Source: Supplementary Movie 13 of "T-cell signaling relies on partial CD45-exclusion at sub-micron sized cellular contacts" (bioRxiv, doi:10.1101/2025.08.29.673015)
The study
The authors film human primary CD8+ T cells meeting living tumor cells, to study how contacts form and how T-cell receptor signaling starts.

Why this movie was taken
It compares contact formation with calcium signaling. T cells were added on top of a monolayer of U-2 OS osteosarcoma cells without added ICAM-1 (an integrin ligand), carrying a low density (about 1 per µm²) of N-Med ImmTAC, a bispecific protein used as a T-cell receptor ligand. The full legend was not available; the target-cell type comes from the main text. Panels, left to right: CD58-HaloTag on the target cells (JF549; cyan in overlay), which binds CD2 on T cells and is used to mark close contacts; CD45 antibody, a T-cell surface marker (magenta in overlay); overlay; calcium in the T-cell cytosol (Fluo-4, brighter when calcium rises); brightfield. Widefield epifluorescence, shown as maximum-intensity projections of a focal stack. Clock 00:00 to 03:00, read as min:s; stacks about 20 s apart according to the methods. Scale bar 5 µm.

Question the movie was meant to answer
How does contact formation relate in time to any change in T-cell calcium?

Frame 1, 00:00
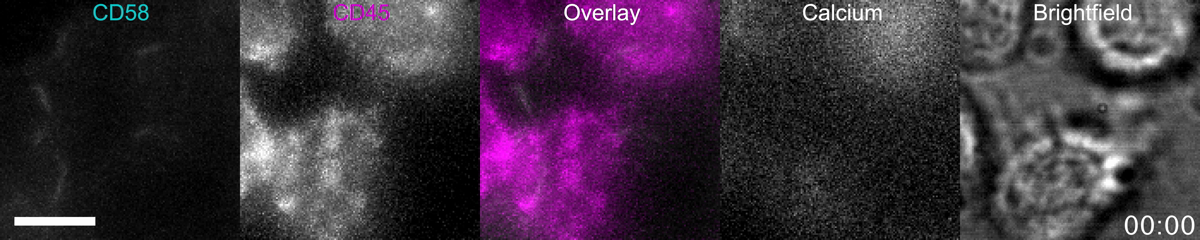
CD8+ T cells are settling on a living osteosarcoma monolayer, and the T cell of interest appears to be resting or only beginning to probe. Its surface is known from other work to be covered in microvilli and a bulky glycocalyx that includes the large phosphatase CD45. To read the tumor cell, it must bring the two membranes within about 15 nm, where CD2 binds CD58 and the T-cell receptor can reach the sparse ImmTAC ligand. In such close contacts CD45 tends to be excluded, which favours receptor phosphorylation. PLCγ1 then makes IP3, calcium leaves the ER, and store-operated channels sustain the rise. Without added ICAM-1, integrin LFA-1 has less ligand to help adhesion, so CD2–CD58 may carry more of the load.

At this point CD58 shows only faint, thin lines, probably edges or folds of the tumor-cell membrane, with no bright puncta beneath the T cell that would mark close contacts. CD45 is patchy over the T cell, which could reflect surface ruffles and microvilli; the projection cannot establish exclusion. Fluo-4 gives a faint but measurable outline of this cell, consistent with low resting calcium. A neighbouring T cell is about three times brighter above background, perhaps because it is already signaling, or from dye loading or thickness. The test is whether CD58 accumulates before calcium rises, and by how long.

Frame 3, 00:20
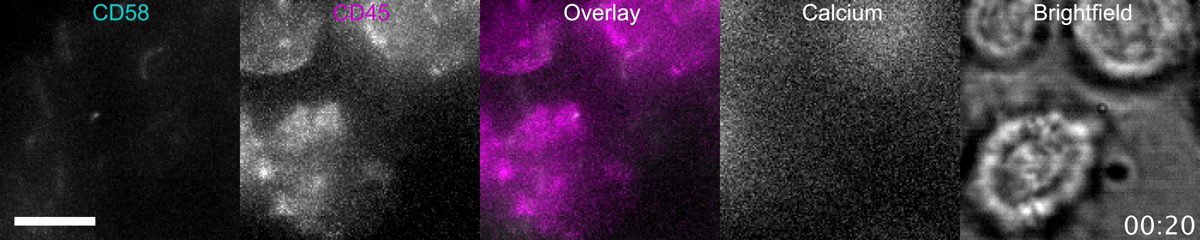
The T cell has changed shape and may be making its first close contact, but it has not begun to signal through calcium. Its body is rounder and more sharply outlined, having drawn in or shifted away from the irregular side it had at 00:00. This fits a loosely attached, actin-driven cell still probing, although a small focus difference could add to the effect.

A single CD58 punctum, about half a micrometre across, has appeared at the T cell's margin, beside a dense CD45 patch. CD2 on a microvillus tip probably trapped CD58 there, but a small tumor-cell membrane fold could look the same, so it needs to persist or grow. CD45 shows no clear gap at this spot; a hole that small would be blurred and masked by CD45 on membrane above it. Fluo-4 remains near background. If the punctum is a contact, it precedes any calcium rise, perhaps because it has engaged too few of the sparse ImmTAC ligands.

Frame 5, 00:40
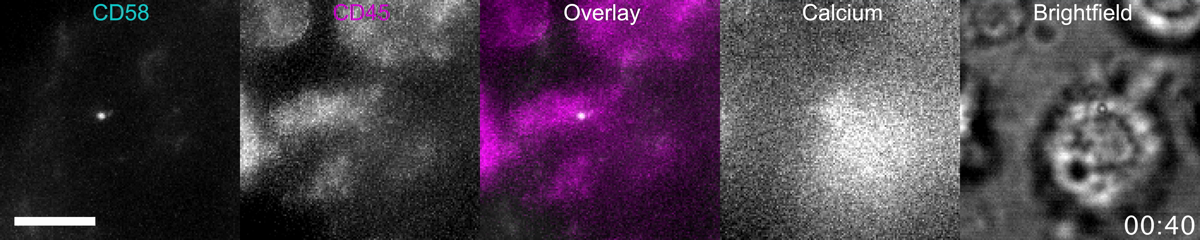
The T cell has now switched on calcium signaling, and the candidate contact came first. Fluo-4, near background at 00:20, now shines strongly and diffusely over the rounded cell body, as expected when calcium released from the ER spreads through the cytosol, probably with store-operated entry following.

The CD58 punctum has persisted almost in place and brightened while staying tiny, making a CD2–CD58 contact more likely than a passing fold. The body seems to have swung several micrometres past it, so this spot may act as a tether. The lag between punctum and calcium is under about 40 s at this sampling. One small contact could therefore be enough to trigger the cell, even with sparse ImmTAC, although dimmer contacts may be missed.

CD45 forms a band alongside the punctum, but shows no resolvable exclusion. CD45 and brightfield outlines match poorly, probably because the cell moved between exposures, so the cell's identity across frames is likely but not certain.

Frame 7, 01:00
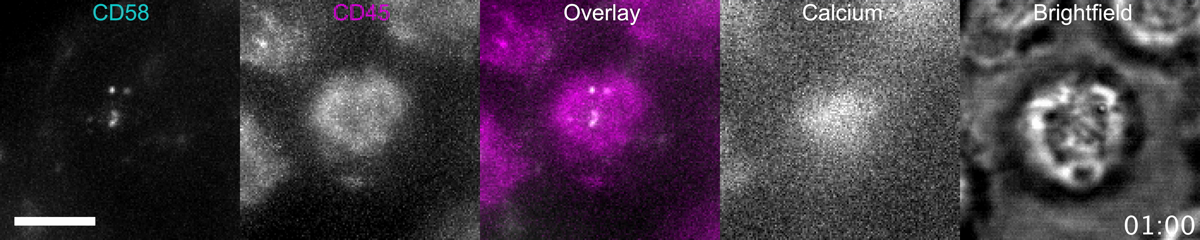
The T cell has followed its first calcium rise by settling over the tumor cell and making more close contacts. Its body has moved back across the original tether site. CD58 now marks two new puncta and a short, irregular cluster near the first spot, about 1.5 µm apart and all inside the cell's footprint. Separate spots suggest that several microvilli or small protrusions are trapping CD58 through CD2, rather than one contact widening. Receptor signaling may promote this by remodelling actin, though simple settling would also bring more tips into reach.

Fluo-4 remains above background but is dimmer and covers a smaller area. Pumps may be clearing part of the first calcium release, although less blur from a settled cell could contribute. Calcium therefore rose before this multiplication of contacts.

CD45 now forms a rounded disc matching the brightfield body, supporting motion as the cause of the earlier mismatch. It shows no clear holes at the CD58 puncta, so exclusion remains unresolved.

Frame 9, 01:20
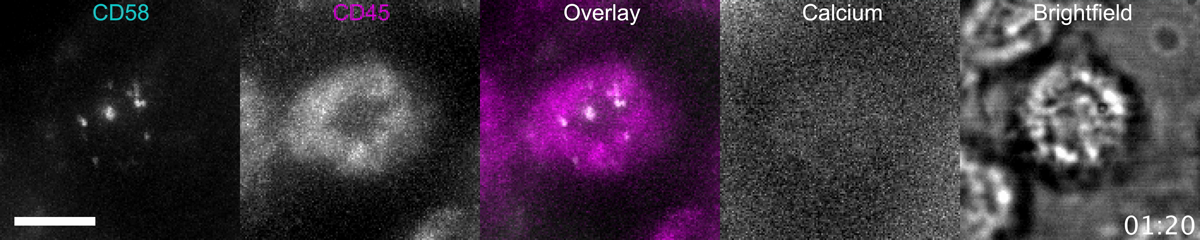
The T cell is spreading and multiplying its contacts while its first calcium signal has collapsed, so contact number and calcium are moving in opposite directions. Its dense CD45 footprint has widened from about 6 by 5 µm to about 8 by 6 µm. CD58 now marks a central cluster and several puncta scattered over about 4–5 µm, nearly all within that footprint. In T cells on supported bilayers, calcium marks the onset of just such a spreading stage, in which footprint and contact number both increase (PMC10036606). Here CD2 on more microvilli has probably trapped CD58 as the cell settles, which needs adhesion and actin but apparently not high calcium at that moment.

Fluo-4 still outlines the cell faintly, but at only about a sixth of its 00:40 height above the surroundings and close to its 00:00 level. Pumps have probably outpaced release and entry. Receptor triggering by sparse ligand may have been too brief to hold channels open, so my earlier suggestion of following store-operated entry looks weaker.

CD45 now forms a ring around a dimmer centre 2–3 µm wide. The central CD58 cluster lies there, which could hint at exclusion, but outer puncta overlap bright CD45. The dim centre may instead reflect focus or cell shape.

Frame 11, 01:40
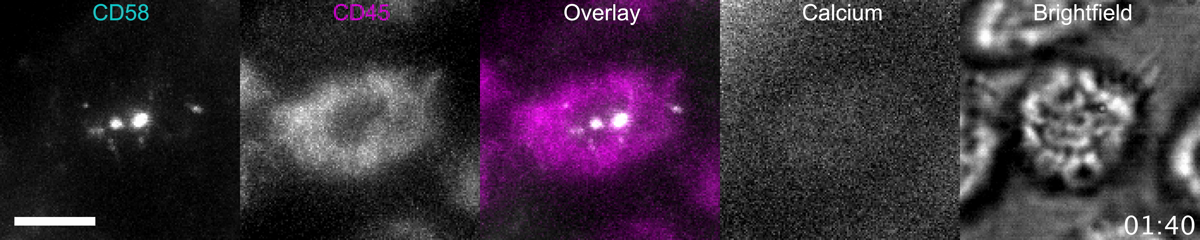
The T cell is consolidating its contacts while calcium stays low. The scattered CD58 puncta of 01:20 have given way to two much brighter central spots, the larger about 1 µm across, with only faint small ones around them. CD2 is probably trapping more diffusing CD58 there, while actin flow may pull small contacts together; at 20 s sampling, I cannot tell merging from growth of some and loss of others.

The cell is also reaching outward: CD45 draws out into a point on one side, brightfield shows thin spikes there, and an elongated CD58 spot lies near that margin, beyond the main cell body. A protrusion has probably made a new contact.

Fluo-4 holds the same faint cell outline as at 01:20, close to its level before the rise, so the fall was not a single weak exposure. The cell still holds dye, and its calcium has returned to about rest. Larger CD2–CD58 contacts therefore do not by themselves restore calcium. The CD45 ring persists, but its dim centre matches the bright puncta only partly, so exclusion remains unproven.

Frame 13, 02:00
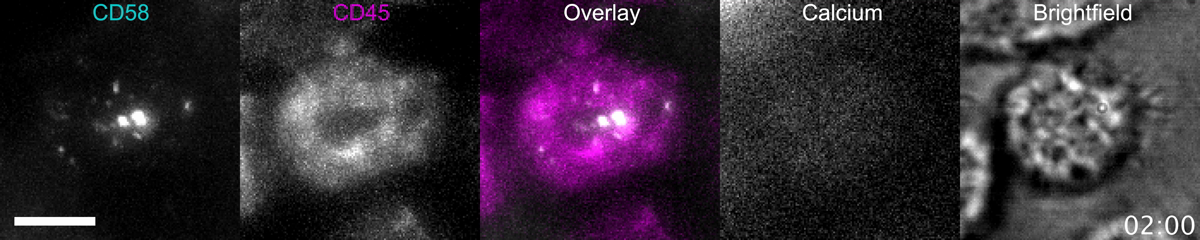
The T cell is gathering its contacts inward while calcium stays low. The two bright CD58 spots now sit about 1 µm apart instead of about 1.5 µm, and the elongated spot near the protrusive margin has moved roughly half a micrometre toward them. Converging movement favours retrograde actin flow dragging CD2-bound CD58 inward, although whole-cell drift could contribute. This weakens growth and loss as the only explanation for the earlier consolidation.

Contact formation has not stopped: small CD58 puncta have appeared or brightened farther out, probably under newly engaged microvilli. Brightfield still shows fine spikes on the protrusive side, but CD45 there has lost its sharp point, so that protrusion has probably pulled back or spread.

Fluo-4 keeps its faint resting-level outline of the cell although the field around it has darkened, so these added contacts coincide with no detectable second calcium rise. The dim CD45 centre is clearer, but the main CD58 spots lie toward one end of it, so local exclusion alone does not explain its shape.

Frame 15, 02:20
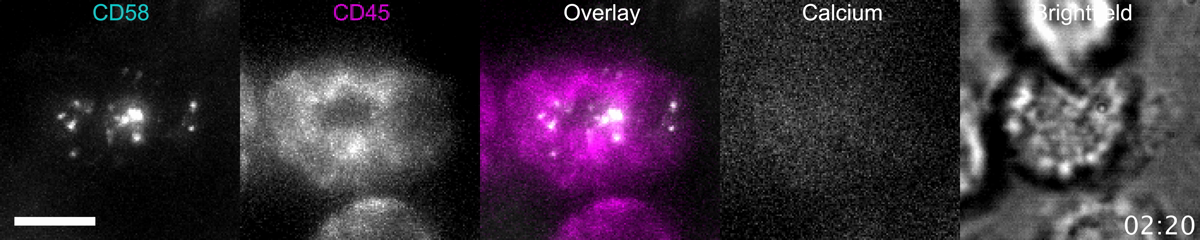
The T cell is adding contacts at its periphery, still without a detectable second calcium rise. On the formerly spiky side, a faint CD45 skirt reaches beyond the rounded brightfield body, which suggests a thin, actin-driven lamella; it was already present at 02:00 and its edge has advanced little. The CD58 spot near that margin has brightened and a second has appeared about 1.4 µm from it, while on the opposite side faint spots have become a brighter group. New membrane tips are probably trapping CD58 through CD2 beneath area the cell already covers, adding to the inward gathering at 02:00.

Centrally, the two large CD58 spots have become one irregular cluster with smaller spots beside it, consistent with continued coalescence.

The dim CD45 centre is smaller and the brightest CD58 sits at its edge, further weakening exclusion as its cause. A refractile cell now overlaps the T cell in brightfield but has no matching CD45 outline, so it may be floating above. Fluo-4 over the cell is unchanged from 02:00 relative to its surroundings, so the extra peripheral contacts do not bring back a visible calcium signal.

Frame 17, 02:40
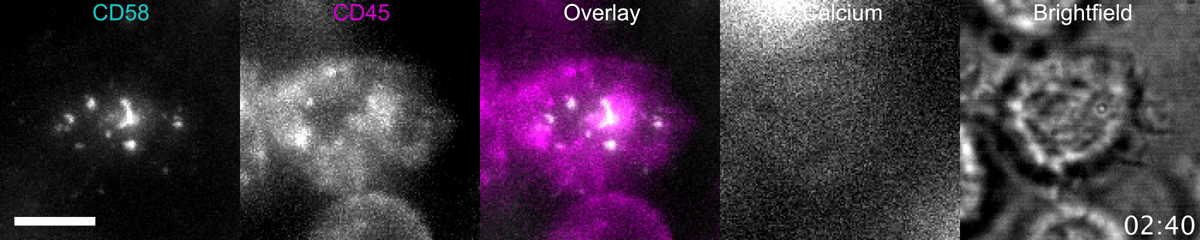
The T cell is drawing its contacts inward while its own calcium still shows no detectable second rise. The two CD58 puncta beneath the outer extension have each moved about 0.8 µm toward the centre, and a spot on the opposite side also seems to have shifted inward, while the main cluster barely moved. That pattern argues against whole-cell drift. About 40 nm/s lies between the slow, integrin-braked actin flow of about 15 nm/s and the 85–95 nm/s seen without that brake in Jurkat T cells on coated glass (PMC5778112), so actin is probably dragging CD2-bound CD58. The central contact has become a branched streak about 2 µm long, probably by linking neighbouring spots.

CD45 tapers again on the extended side, and brightfield shows fine spikes there, so protrusion continues alongside the inward movement. CD45 is patchier, with no gap matching the CD58 streak.

Fluo-4 has brightened strongly at two edges of the field, probably from neighbouring cells rather than this one. On the side away from the brighter glow, this cell still stands out from its surroundings by about as much as at 02:20. The haze could mask only a small rise.

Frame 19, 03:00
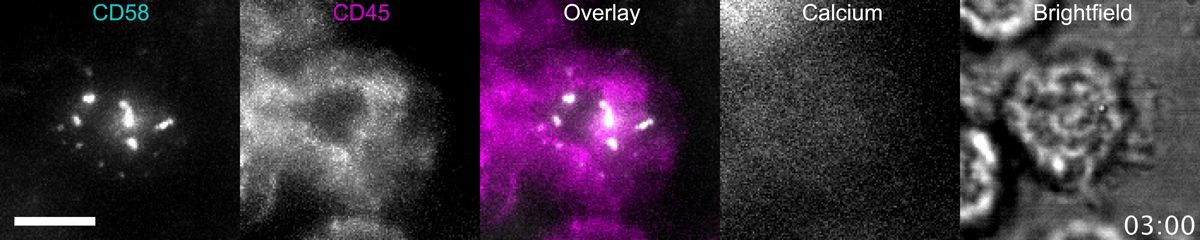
The T cell is still pulling contacts inward on its extended side, and its contacts have grown without a sustained calcium response. There the outer CD58 punctum has moved roughly another 0.8 µm inward, near the speed seen before, and now forms a bright, elongated spot, probably after linking with a smaller neighbour. The central streak stays put, and on the opposite side one spot has moved in by about 0.4 µm while others hold still. The movement is therefore largely one-sided: retrograde actin flow, or withdrawal of that protrusion with its contacts attached, could produce it.

The second reading has some support, because CD45 has lost its taper and its margin beside that punctum has drawn back by more than 1 µm, although fine spikes persist in brightfield. Its dim centre is clear again, but the main CD58 cluster lies at its edge, so cell shape or focus explains it better than exclusion.

The Fluo-4 edge glow has weakened, making a masked rise less likely, and this cell stays close to its resting level. If the T cell is the same throughout, a small contact preceded one brief calcium rise, and most contact growth followed. Sparse ligand may have triggered too few receptors to sustain signaling.

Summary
To read a tumor cell, a T cell must bring small patches of membrane close enough for CD2 to bind CD58 and for receptors to reach ligand; in other work, receptor triggering then releases calcium from the ER and opens store-operated channels. Here, no candidate contact was visible at 00:00. A single CD58 punctum appeared at 00:20 while Fluo-4 stayed near background, and at 00:40 Fluo-4 was bright across the T-cell body, with the punctum still tiny. Calcium was dimmer at 01:00 and from 01:20 had returned to about its 00:00 level, leaving only a faint cell outline. Meanwhile the footprint widened and CD58 puncta multiplied (01:00–01:20), consolidated into bright central spots (01:40–02:00), and were added near the cell's edges (02:20). Outer puncta on one side then moved inward (02:40–03:00), probably carried by actin flow or by a withdrawing protrusion. This order resembles the scanning, calcium-marked spreading and centripetal stages described for T cells on supported bilayers (PMC10036606). The cell therefore probably began with one microvillus-scale contact, signaled briefly, and built most of its adhesion afterward. Its shifts in position up to 00:40 leave some doubt that it is the same T cell throughout.

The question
The movie answers this partly. The first candidate contact came before the calcium rise: CD58 formed a punctum at 00:20 with low Fluo-4, and Fluo-4 was high at 00:40. Sampling every 20 s puts the lag above zero but below about 40 s. Most contact growth followed, from 01:00 to 03:00, without a visible second rise, so extensive contact was not required for the initial signal and did not sustain it. A T cell in a companion movie of the same study shows the same order: one small punctum, bright Fluo-4 within 20 s, then a fall while contacts kept growing. The order does not prove that this punctum triggered calcium: dimmer contacts could be missed, identity across the early frames is uncertain, and there is no ligand-free comparison. Glow from neighbouring cells around 02:40 could also hide a small rise.

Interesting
1. The T cell's calcium rise was brief although contacts kept growing. Fluo-4 fell to about a sixth of its height above the surroundings by 01:20 and then held near its 00:00 level, so large dye loss or bleaching is unlikely. Sparse ligand may trigger too few receptors to keep channels open, but a sharp peak followed by decline could also be this cell type's usual first response. Confidence in the fall is fairly high, in its cause low. Ratiometric imaging, an ionomycin pulse at the end and a ligand titration would test this.

2. Outer CD58 puncta on the extended side moved inward at about 40 nm/s while the central cluster barely moved (02:20–03:00), and those on the opposite side moved less clearly. Actin flow may drag CD2-bound CD58, or the protrusion may withdraw with its contacts, since the CD45 edge also drew back by 03:00. I am fairly confident of the movement, less of its cause, since puncta could be replaced between frames. Faster imaging with labelled actin, and acute actin or myosin inhibition, would distinguish these.

3. CD45 repeatedly had a dim centre that matched the CD58 clusters poorly (clear at 02:20 and 03:00). It may reflect cell shape, focus or a central membrane gap rather than exclusion at close contacts. On bilayers about a third or more of CD45 leaves such contacts (PMC10036606), a loss that CD45 on overlying membrane could mask here. Confidence in any cause is low. TIRF or lattice light-sheet imaging with a general membrane dye would show whether CD45 itself is depleted.

